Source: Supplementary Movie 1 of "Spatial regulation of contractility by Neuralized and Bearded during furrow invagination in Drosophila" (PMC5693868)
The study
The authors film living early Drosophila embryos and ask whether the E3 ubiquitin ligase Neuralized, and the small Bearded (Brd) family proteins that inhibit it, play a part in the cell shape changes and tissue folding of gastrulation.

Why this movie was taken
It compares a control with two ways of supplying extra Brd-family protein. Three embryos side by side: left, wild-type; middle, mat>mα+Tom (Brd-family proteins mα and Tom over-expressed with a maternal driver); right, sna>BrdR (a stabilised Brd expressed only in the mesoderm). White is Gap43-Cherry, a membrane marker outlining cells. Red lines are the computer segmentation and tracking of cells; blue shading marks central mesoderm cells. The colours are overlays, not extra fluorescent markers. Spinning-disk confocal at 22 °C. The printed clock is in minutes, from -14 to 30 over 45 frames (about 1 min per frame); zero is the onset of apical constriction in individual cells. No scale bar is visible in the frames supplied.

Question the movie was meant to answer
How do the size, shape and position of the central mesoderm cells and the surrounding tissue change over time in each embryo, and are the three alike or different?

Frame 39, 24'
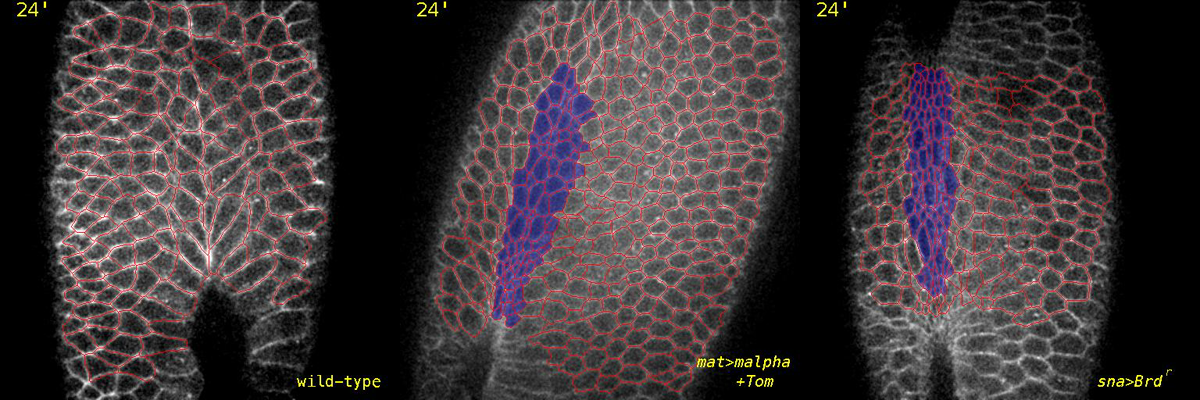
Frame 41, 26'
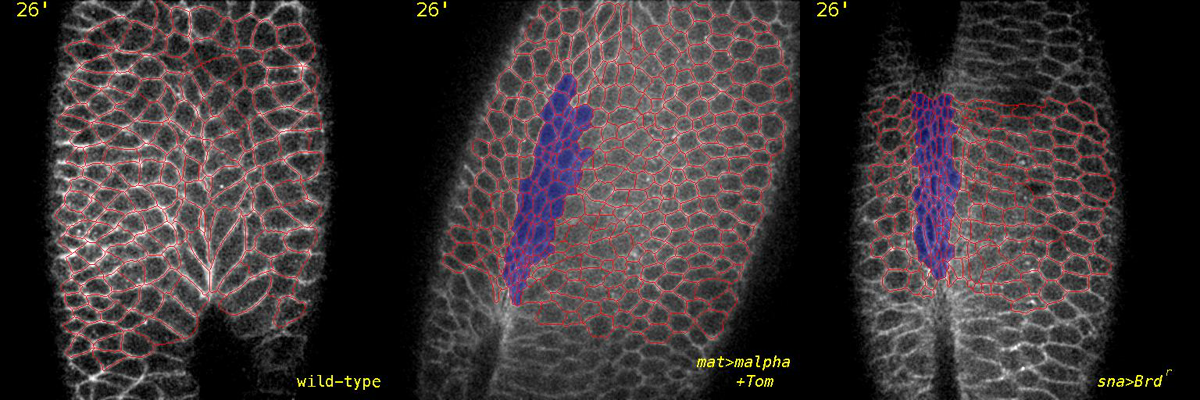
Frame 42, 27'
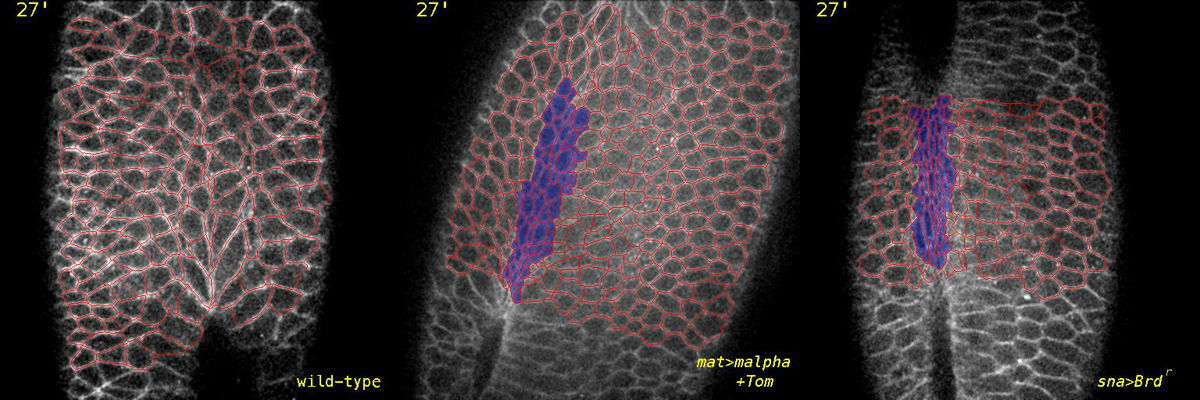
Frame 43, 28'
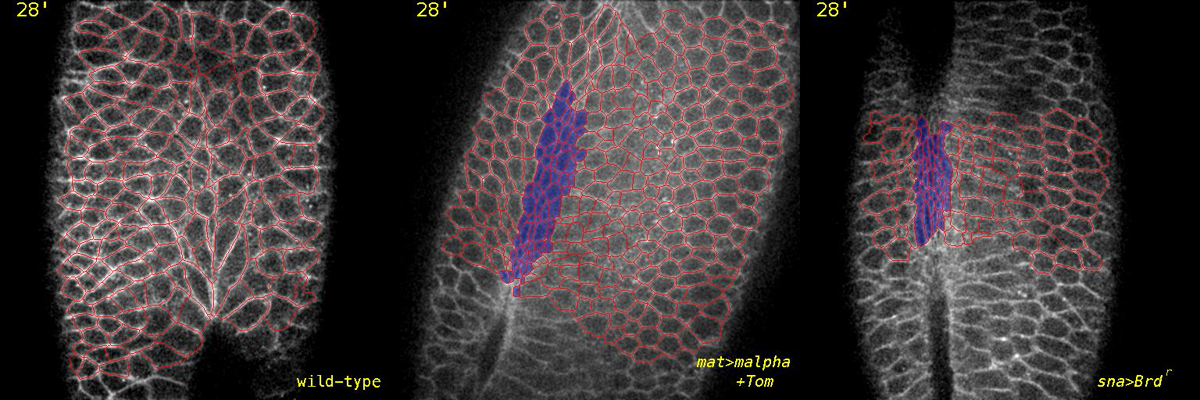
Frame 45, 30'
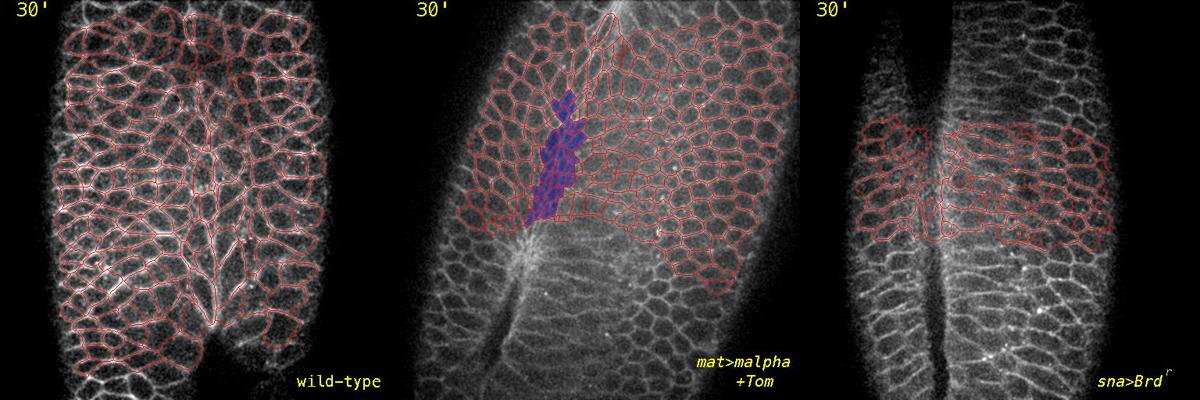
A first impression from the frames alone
Slow constriction ends in rapid folding, at a pace close to that of wild type. Seen: this band narrows gradually for more than 20 min, but its last surface patch then goes in within about two to three minutes. The slit begins to outrun its tissue at 27-30 min, and central cells leave before marginal ones. The last wild-type stretch also folds in one to two minutes, with the same order. Inference: Brd may mainly delay arrival at a mechanical threshold and leave the folding step itself nearly intact. Alternatively, folds closing from both ends may pull the remainder in passively.

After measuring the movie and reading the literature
Late fold looks fast; its flanks stay slow
In one fly embryo with extra Bearded in its mesoderm, the last coloured patch of cells vanishes in about three minutes, as in one normal embryo, but the tissue beside it closes about three times more slowly, so the folding step is not shown to run at normal speed.

Three tests would settle this and cannot be run here: apical depth in cross-section, several sna>BrdR embryos aligned to folding, and ablation of a neighbouring fold. What follows compares one Brd embryo with one wild type.

The first reader saw a band of mesoderm narrow for over 20 min under stabilised Brd and then vanish within two to three minutes, much as in wild type. For the blue label this is right. The last 172 px of patch length goes in three frames, and wild type loses its last 221 px in three. In both, central cells lose their label before marginal ones.

The tissue tells a different story. During patch loss the flanks approach each other at 12.75 px/min in wild type (10.0-15.3) and 4.55 in the Brd embryo (3.5-5.2); all six Brd intervals are slower than all six wild-type ones, with no rise at the fold. Extra motion added to the Brd images was recovered, so a wild-type pace would have been seen. Relative narrowing is slower too, including the final step (38% against 65%). The slit front advances ~36 px/min in wild type and ~8 in the Brd embryo, rising to ~20 at the end.

Some results go the other way. That late slit speed-up holds at every cut-off, and the last narrowing step is abrupt in Brd as well. Wild-type flanks themselves rise only mildly at folding, so flank speed is a proxy for inward motion, not a measure of it.

Why does the patch vanish so abruptly? Segmentation used a single basal plane, one frame per minute, and cells sinking steadily would leave it almost at once (inference). Constricted cells are still visible at frame 44 between blue remnants. A shared apical-area threshold is doubtful: 78 px per cell with Brd against 121 px, from equal starts. Other thresholds, and pulling from both ends, stay open and untested.

neur-degrad, the closest relative, ends its movie before the last patch folds.

The paper reports delayed invagination, slow constriction and slow myosin build-up in sna>BrdR, and simulates slow constriction followed by folding. The general idea was tested later: slowing constriction two-fold by zip RNAi leaves the transition and invagination apparently normal (PMC9081377), within a bistable picture. I judge the abrupt disappearance real as displayed, the wild-type-like pace unsupported, and the mechanism idea already in print.

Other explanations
1. Brd delays arrival at a mechanical threshold and folding is intact (about 17%). For: similar 3-min patch loss and order; published bistability; zip RNAi slows constriction 2-fold yet invagination looks normal. Against: flanks and slit are slower; area per cell at loss is 78 versus 121 px, against a shared apical-area threshold (Fig. 1f,h end at ~0.34 and ~0.24); taller sna>BrdR cells in fixed sections. A threshold in tension or another variable is not excluded.

2. Folds closing from both ends pull the remainder in (about 20%). For: both patch ends retreat over frames 34-43 (lower 337 to 243, upper 15 to 119); the slit speeds up when little tissue is left. Against: no ablation, one embryo, and the wild-type stretch also folds quickly, mostly from the posterior side.

3. Pure tracking loss with no folding (about 3%). Against: the dark slit and straightened flank cells show real folding.

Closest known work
Nearest, PMC9081377 (passages opened). Same: constriction slowed ~2-fold by zip RNAi, no delay at the transition, subsequent invagination appears normal, which is the proposed idea tested in cross-section. Differs: myosin knockdown, not Brd. It also reports that disrupting lateral ectoderm causes a long pause.

PMC8896829 (passages opened): two-step folding, bistable mesoderm; acute optogenetic inhibition instead of Brd.
PMC9187723 (passages opened): furrow propagates along the head-tail axis from a finite threshold of pre-stress; no Brd or Neur perturbation.
PMC5693868 (source, opened): delay, slow constriction, simulated delayed folding.
PMC3325263, PMC8284804, PMC5042651: abstract openings only, not opened.

Left as new: only the one-embryo measurement that flanks stay at about a third of wild-type speed through patch loss, which fits the paper's stated delay.

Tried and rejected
- Blue-mask area, length and row-aligned width: reproduces the rapid loss, but follows the label and not the tissue.
- First registration run: noisy from lateral jitter; replaced by left-right difference, outline-referenced motion and boxes nearer the midline.
- Fear that BrdR left boxes near the embryo edge hide fast motion: rejected, added motion was recovered.
- One wild-type interval (frame 23) has a wide box-resampling range, 3.0-13.2; kept, median 12.4.
- Upper slit front in wild type: no usable series.
- Cell counts come from thresholding the overlay and are approximate.
- neur-degrad and mat>mα+Tom cannot test the final step; both films end before it.

